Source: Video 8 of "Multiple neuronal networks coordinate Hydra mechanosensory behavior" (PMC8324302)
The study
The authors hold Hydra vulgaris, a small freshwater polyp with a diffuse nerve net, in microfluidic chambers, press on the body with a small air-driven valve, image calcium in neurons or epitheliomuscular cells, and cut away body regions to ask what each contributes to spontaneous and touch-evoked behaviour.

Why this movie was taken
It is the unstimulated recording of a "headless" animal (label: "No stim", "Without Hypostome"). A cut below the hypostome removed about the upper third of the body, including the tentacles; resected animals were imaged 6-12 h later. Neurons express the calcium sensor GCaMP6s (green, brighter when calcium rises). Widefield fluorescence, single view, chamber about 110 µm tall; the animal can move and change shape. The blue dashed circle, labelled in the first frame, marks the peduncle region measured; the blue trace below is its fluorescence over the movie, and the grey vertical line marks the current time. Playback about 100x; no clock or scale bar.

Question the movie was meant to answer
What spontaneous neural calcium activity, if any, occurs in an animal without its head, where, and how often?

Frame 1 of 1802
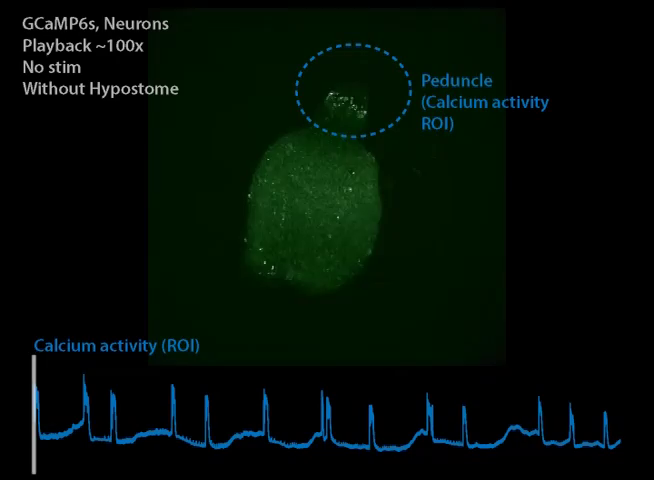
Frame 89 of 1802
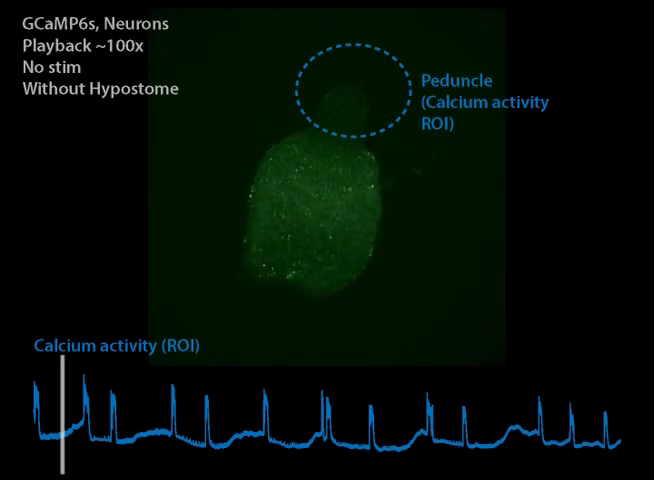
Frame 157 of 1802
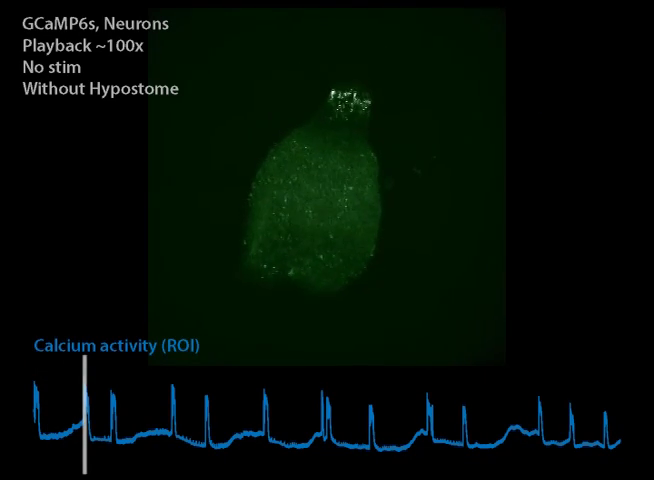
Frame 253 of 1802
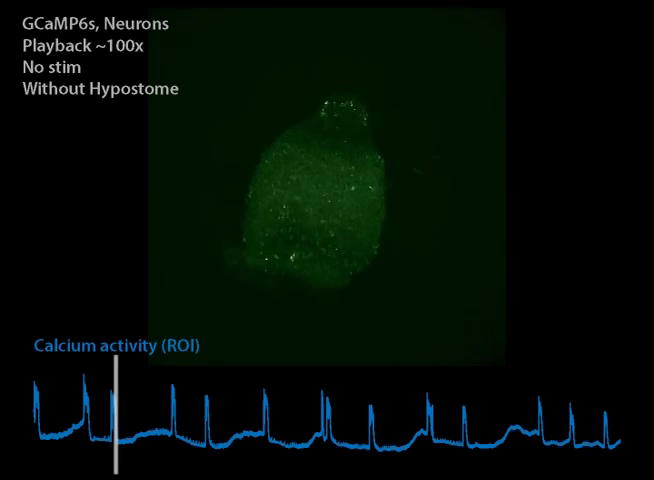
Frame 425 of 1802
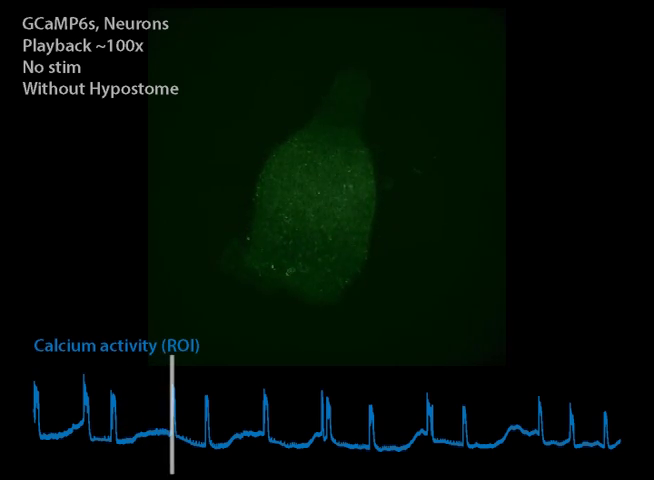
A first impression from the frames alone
Gap length splits cleanly by whether the animal elongates: every gap with an elongation bout is long, every gap without one is short. Frames and trace: onsets read from the trace lie near frames 1, 155, 240, 427, 528, 710, 885, 902, 1032, 1211, 1320, 1552, 1649 and 1756. The gaps with a clear stretch and swell (before 155, 427, 710, 885, 1211, 1552) last about 150-235 frames. The gaps without a large one (before 240, 528, 902, 1032, 1320, 1649, 1756) last about 15-130. The notes call the rhythm irregular, but this looks like two behavioural modes. In the three late-elongating gaps the stretch begins roughly 100 frames after the burst, about when several other gaps end in a new burst. Inference: at that point the net may either fire again or start elongating, and elongation may hold off the contraction pacemaker. The simpler alternative is that elongation is slow and is only seen when a gap happens to be long. With 13 gaps from one animal the two cannot be separated.

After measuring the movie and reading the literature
Headless Hydra: long pauses come with body stretching
In one headless Hydra, the six pauses between foot nerve bursts in which the body slowly stretched were all longer than the six in which it stayed squat, but whether stretching delays the next burst is untested and the clean split was not found in five other movies.

Whether stretching delays the next burst was not tested by manipulation, and the clean pattern below was found in one animal and in none of five other movies.

A Hydra deprived of its head still fires bursts from its foot region, and each burst shortens the body. The paper pools the intervals between contractions. Here I asked whether the pauses come in kinds.

In this animal they do. I tracked the foot tip, the cut edge and the column width separately from the plotted calcium trace. In six pauses the body lengthened by 12-17% (measurable in five) and narrowed by 9-12%; these lasted 156-236 frames. In six others it barely changed (length +3-7%, width at most -2%); these lasted 84-128 frames. One 16-frame doublet could not be classified. Length times width stayed nearly constant in the pairs checked, so the body was reshaped rather than inflated.

The obvious objection is that elongation needs time, so only long pauses show it. A limited test is possible, because elongation starts 76-148 frames after a burst, overlapping the short pauses. Between 80 and 135 frames, unstretched pauses ended six times in 276 frames at risk and stretched ones never in 206. Chance gives this with probability 0.02-0.09, depending on how onset is defined. The objection is weakened, not removed. A state set by the preceding burst could also fix both elongation and delay; pause types alternate in 9 of 11 steps (p 0.07).

Other movies are mixed. In a headless animal imaged in muscle (movie 12), longer pauses show more thinning (Spearman 0.66), but bursts did end stretched pauses at 128 and 132 frames, and an unstretched pause lasted 132. In a bisected animal (movie 6), the four pauses ending with the thinnest body lasted 61-86 frames against a median of 31, a grouping chosen after seeing the data; a thicker one reached 68. In the stimulated headless animal (movie 9), one long pause after stimulation contains an elongation, but a pause of about 190 frames before it shows none. In the body column (movie 16), a 100-frame pause had the largest thinning. The whole animal (movie 2) shows no measurable bouts.

Elongation-contraction cycling in intact Hydra, with a circuit linked to each, is already described (PMC7452734). What is left as new is sorting the pauses of a headless animal by elongation. The classical pacemaker papers and Dupre and Yuste 2017 could not be read, so I call this a new case of a known kind. The decisive step is to measure burst probability at matched times in many headless animals, then silence elongation-linked neurons and see whether long pauses disappear.

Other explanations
1. Selection by time: elongation is slow and only shows in gaps that happen to be long. FOR: every bout starts 76-148 frames after a burst. AGAINST: at 128 frames 5 of the 7 open gaps were already elongating and the one that fired was not. Not excluded. 0.35.
2. Common cause: something set by the previous burst fixes both gap length and elongation. FOR: gap types alternate in 9 of 11 steps. AGAINST: p 0.07; not evident in movie 12. Cannot be separated from the favoured reading and overlaps it.
3. A separate slow elongation clock. FOR: onsets 212-296 frames apart, CV 0.13, versus burst-gap CV 0.33. AGAINST: 5 intervals; onset is at least as tightly timed from the preceding burst (SD 26 frames) as from the previous onset (SD 36). 0.15.
4. Osmotic filling stretching the body until it contracts. FOR: published cycle model (PMC7452734). AGAINST: projected area constant in three gap pairs; elongation goes with longer waits here. Volume not measured. 0.05.
5. Artefact of trace baseline, bleaching or focus. The slow humps in the blue trace coincide with elongation and may reflect peduncle shape in the ROI, but shape was measured separately. Below 0.03.

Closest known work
Nearest opened: PMC7452734. Intact Hydra show a spontaneous cycle of elongation and contraction; CB neurons go with contraction, RP1 with elongation; body width cycles are plotted. Same: elongation then contraction. Differs: not headless, gaps not sorted by elongation in the passages read, and its model has filling and mechanosensation speed the cycle. Left as new: sorting one headless animal's pauses by elongation.
PMC5922975 (opened): classifies elongation and contraction in intact Hydra and says it does not recover transition probabilities.
PMC5423359, Dupre & Yuste 2017: tried, not available.
Passano & McCullough 1963, 1964: known only through citations, not opened; the most likely place for a prior report.
PMC5698334, PMC10396340, PMC3882753: seen in search results only, not opened.

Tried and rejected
Movie 9: segmentation unreliable before frame 100 (label) and weak during stimulation; the two unstimulated pauses disagree. Movies 2 and 6: burst picking from every-4th-frame images missed bursts; movie 6 bursts were taken from the drawn trace (46 gaps; 45 scored by end width). The 98 px cut in movie 6 was chosen after seeing the plot, so that grouping is descriptive. Movie 12: four small humps (13, 257, 605, 1181) removed by hand, and its first gap loses 16.7% or 5.1% of width depending on where recoil ends, so its statistics depend on these choices. Movie 16: automatic peaks miss some small contractions. Osmotic swelling not favoured (constant projected area in three pairs). Independent clock not favoured. Column neurons cannot be resolved singly at this sampling.

